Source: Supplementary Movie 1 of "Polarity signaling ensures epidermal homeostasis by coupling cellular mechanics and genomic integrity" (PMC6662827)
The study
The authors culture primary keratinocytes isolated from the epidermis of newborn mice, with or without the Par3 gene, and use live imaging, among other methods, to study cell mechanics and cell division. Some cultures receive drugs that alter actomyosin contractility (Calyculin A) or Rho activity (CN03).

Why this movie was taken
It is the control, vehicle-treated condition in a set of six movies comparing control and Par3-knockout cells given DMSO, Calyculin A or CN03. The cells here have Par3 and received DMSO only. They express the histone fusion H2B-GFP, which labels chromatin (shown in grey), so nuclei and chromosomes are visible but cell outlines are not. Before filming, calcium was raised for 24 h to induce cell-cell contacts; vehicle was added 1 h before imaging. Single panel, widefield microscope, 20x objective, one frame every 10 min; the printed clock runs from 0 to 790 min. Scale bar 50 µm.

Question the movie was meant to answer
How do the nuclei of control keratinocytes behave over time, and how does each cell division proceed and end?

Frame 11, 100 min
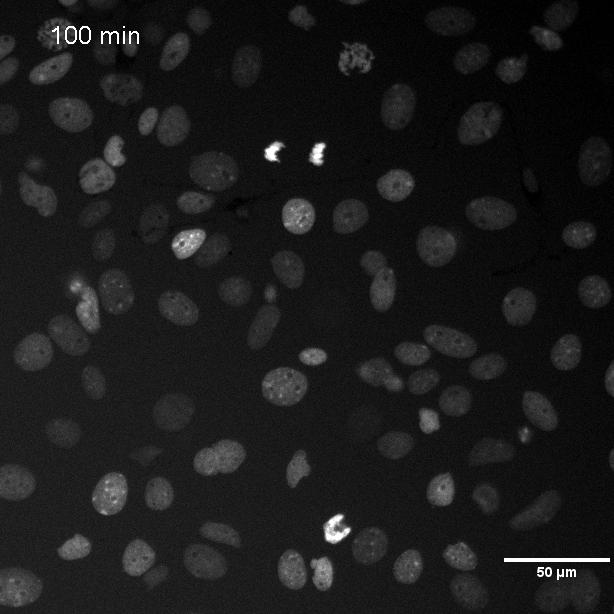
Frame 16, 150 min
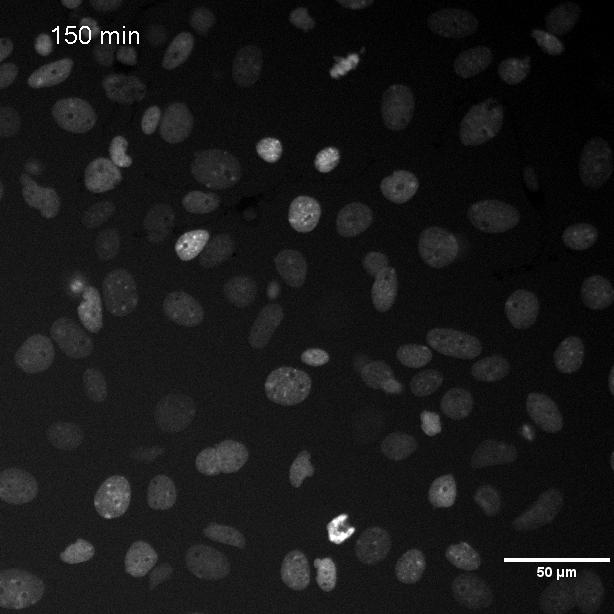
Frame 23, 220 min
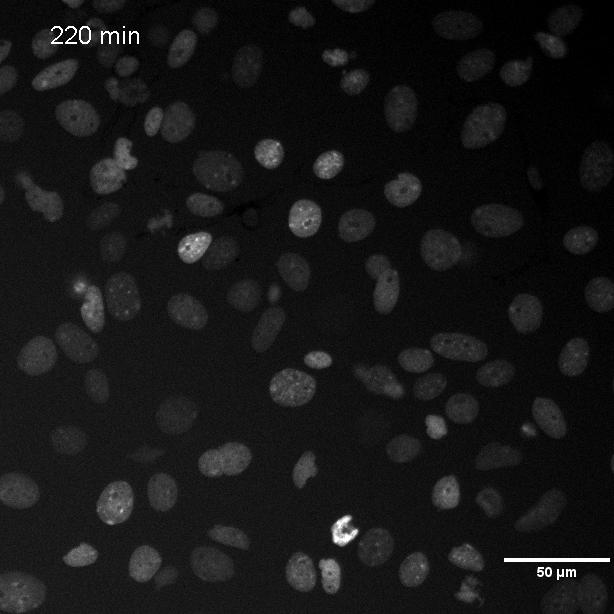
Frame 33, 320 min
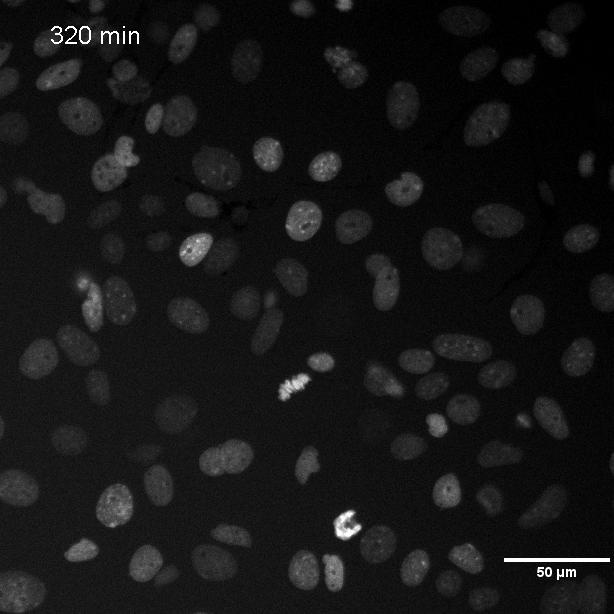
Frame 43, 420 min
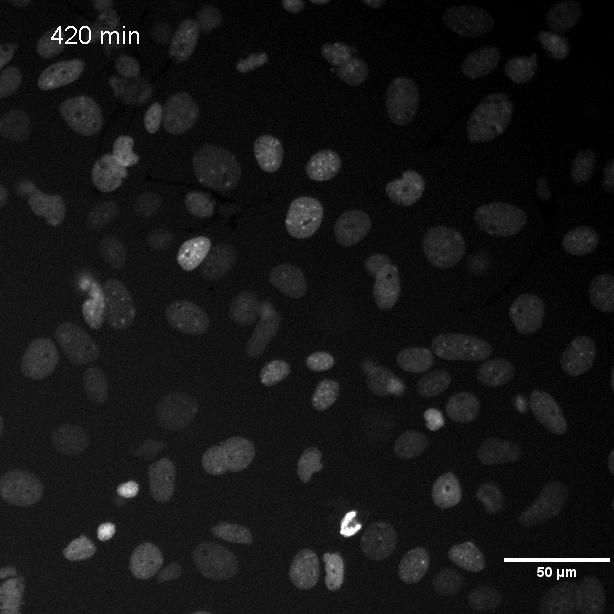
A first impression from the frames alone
Stragglers outside the plate precede lobed daughters that close up again after separating. Seen: chromosomes lie outside the plate at 110-150 min. Two sets separate by 160 min with small chromatin bodies beside and between them. The daughters hold about 15 µm apart to 200 min, then close to contact by about 320 min and stay lobed and touching. Known: misaligned or lagging chromosomes can form micronuclei, and chromatin at the midzone can accompany furrow failure. Inference: a Par3-positive control cell may show missegregation and possibly late furrow regression. Two closely packed mononucleate daughters remain equally possible.

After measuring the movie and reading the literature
Control skin cell mis-sorts chromosomes; nuclei re-approach
In one normal mouse skin cell in culture, chromosomes lie out of place as division's separation step begins, two small chromatin bodies are left outside the daughter nuclei, and the daughters then slide back into contact; whether the cell failed to split cannot be tested in this movie, and the paper already counts faulty divisions in a bit under 30% of control divisions.

Binucleation, the more interesting half of this finding, cannot be tested in these movies: they have no membrane channel. The one substitute I ran gave no support. The touching daughters are rigid (SD of distance 0.12 µm), but other touching nuclei in the same movie are about as rigid, so contact alone explains it.

What is seen, in one cell, is this. The cell near the upper edge starts as one smooth nucleus with no satellite body through frame 10. From 110 min chromosomes lie outside the forming plate. Some join it, but one is still detached in the last frame before anaphase. At 160 min two chromatin masses separate and two bodies are left out, one to the side level with the equator, one between the masses. Each holds roughly 1-2% of the chromatin signal, the order of a mouse chromosome or chromatid. The side body docks on the upper daughter; a body like the midzone one ends in the notch between the nuclei. This is chromosome mis-segregation with high confidence; whole chromosomes and micronuclei are inferred.

The daughters stand 15-16 µm apart until 200 min, reach 10.7 µm by 280 min and stay there for 8.5 h. The reader's account holds, except that contact comes about 40 min earlier. Clear closure of this kind occurs in 2 of 48 tracked pairs in the other five movies, with one doubtful, and in 0 of 5 other tracked pairs here. Yet about seven more pairs approach to 11.5-13.3 µm, so the closure is the end of a range. I put failed cytokinesis at about even odds against two daughters pressed together.

That stragglers caused the re-contact is not supported. One Calyculin A control pair closes after an apparently clean anaphase, and four cells with left-out chromatin keep their daughters apart.

The finding is expected in a control. The paper illustrates lagging chromatin and cytokinesis failure, the latter as two touching nuclei, and plots a bit under 30% aberrant divisions in controls. Its text and its reply to reviewers name a baseline, Par3-independent mitotic inaccuracy. Supplementary Fig. 7 shows a chromatin piece off to one side in a fixed aberrant knockout anaphase. Chromatin-driven furrow regression is known in mammary epithelium. What remains new is one cell's time course showing both signs, the second unproven; a membrane marker and many cells would be needed to take it further.

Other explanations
- Two complete daughters pressed together: about 50% for the contact part. For: other daughters approach (control CN03 frame 28 to about 11.5 µm; control CalA frame 30 to 11.8; KO frame 49 to 13.3), nuclei can overlap in projection, and rigidity is the same in other touching pairs. Against: filled-valley closure is rare among tracked pairs, 2 of 48.
- Midzone chromatin caused furrow regression: about 10-15%. For: the midzone body lies between the nuclei as they close; mechanism published (PMC3343085). Against: a dot, no visible bridge; 0 of 4 other cells with left-out chromatin closed, and one pair closed without it.
- Debris or pre-existing micronucleus: about 6%. Against: no body in frames 1-10; timing and position tie the bodies to the chromosomes.
- Focus, drift, compression or spliced frames: about 2%. Against: bodies are 5-9 times background noise in consecutive frames.
- DMSO or phototoxicity: not separable here.

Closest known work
- Nearest: PMC6662827 (source; opened). Same cells, same two error classes, counted in controls. Left as new: only the time course of one cell showing both signs, with the second unproven.
- PMC5339885, Clasp2 in mouse keratinocytes (opened, passages): misaligned and lagging chromosomes in H2B-GFP movies, after knockdown; no late re-contact in the passages read.
- PMC3343085, telomere dysfunction in human mammary epithelium (opened, passages): persistent chromatin bridges cause furrow regression and binucleation 4.6-12 h after anaphase. Differs: bridges, human cells, proven binucleation; here contact at about 2 h.
- PMC9066052 (opened, passages): misaligned chromosomes outside the spindle zone missegregate and form micronuclei, mostly induced.
- PMC6359495 (opened, passages): late-aligning chromosomes tend to lag in cancer lines.
- PMC11755469 (not opened; abstract only): two neighbouring mononucleate cells may be mistaken for a binucleate one, the ambiguity here.

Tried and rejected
- Rigidity as a test of shared cytoplasm: target SD 0.12 µm looks special against separated sisters but not against other touching pairs. Negative. Linking was lost early for many pairs there, including the target (6 frames), and the first hand-seeded comparators in a check were mis-seeded and are discarded.
- Anaphase detector: many false hits on static nuclei and the scale bar; only pairs checked by eye were tracked, so 48 is not a complete count of divisions.
- Tracker failures: Movie 1 frame 11 first collapsed (0.5 µm), rerun by hand (21.6 to 25.9); Movie 1 frame 42 slipped and is not used as a distance, though by eye its daughters stay apart with a faint blurred body between them at frames 42-43. Some KO CalA and KO CN03 tracks jump to neighbours late (e.g. KO CN03 frame 28, to 36.6 µm), so a late closure could be missed there.
- Rates per condition: not compared; too few events.
- Cell outlines cannot be read from the H2B-GFP background.

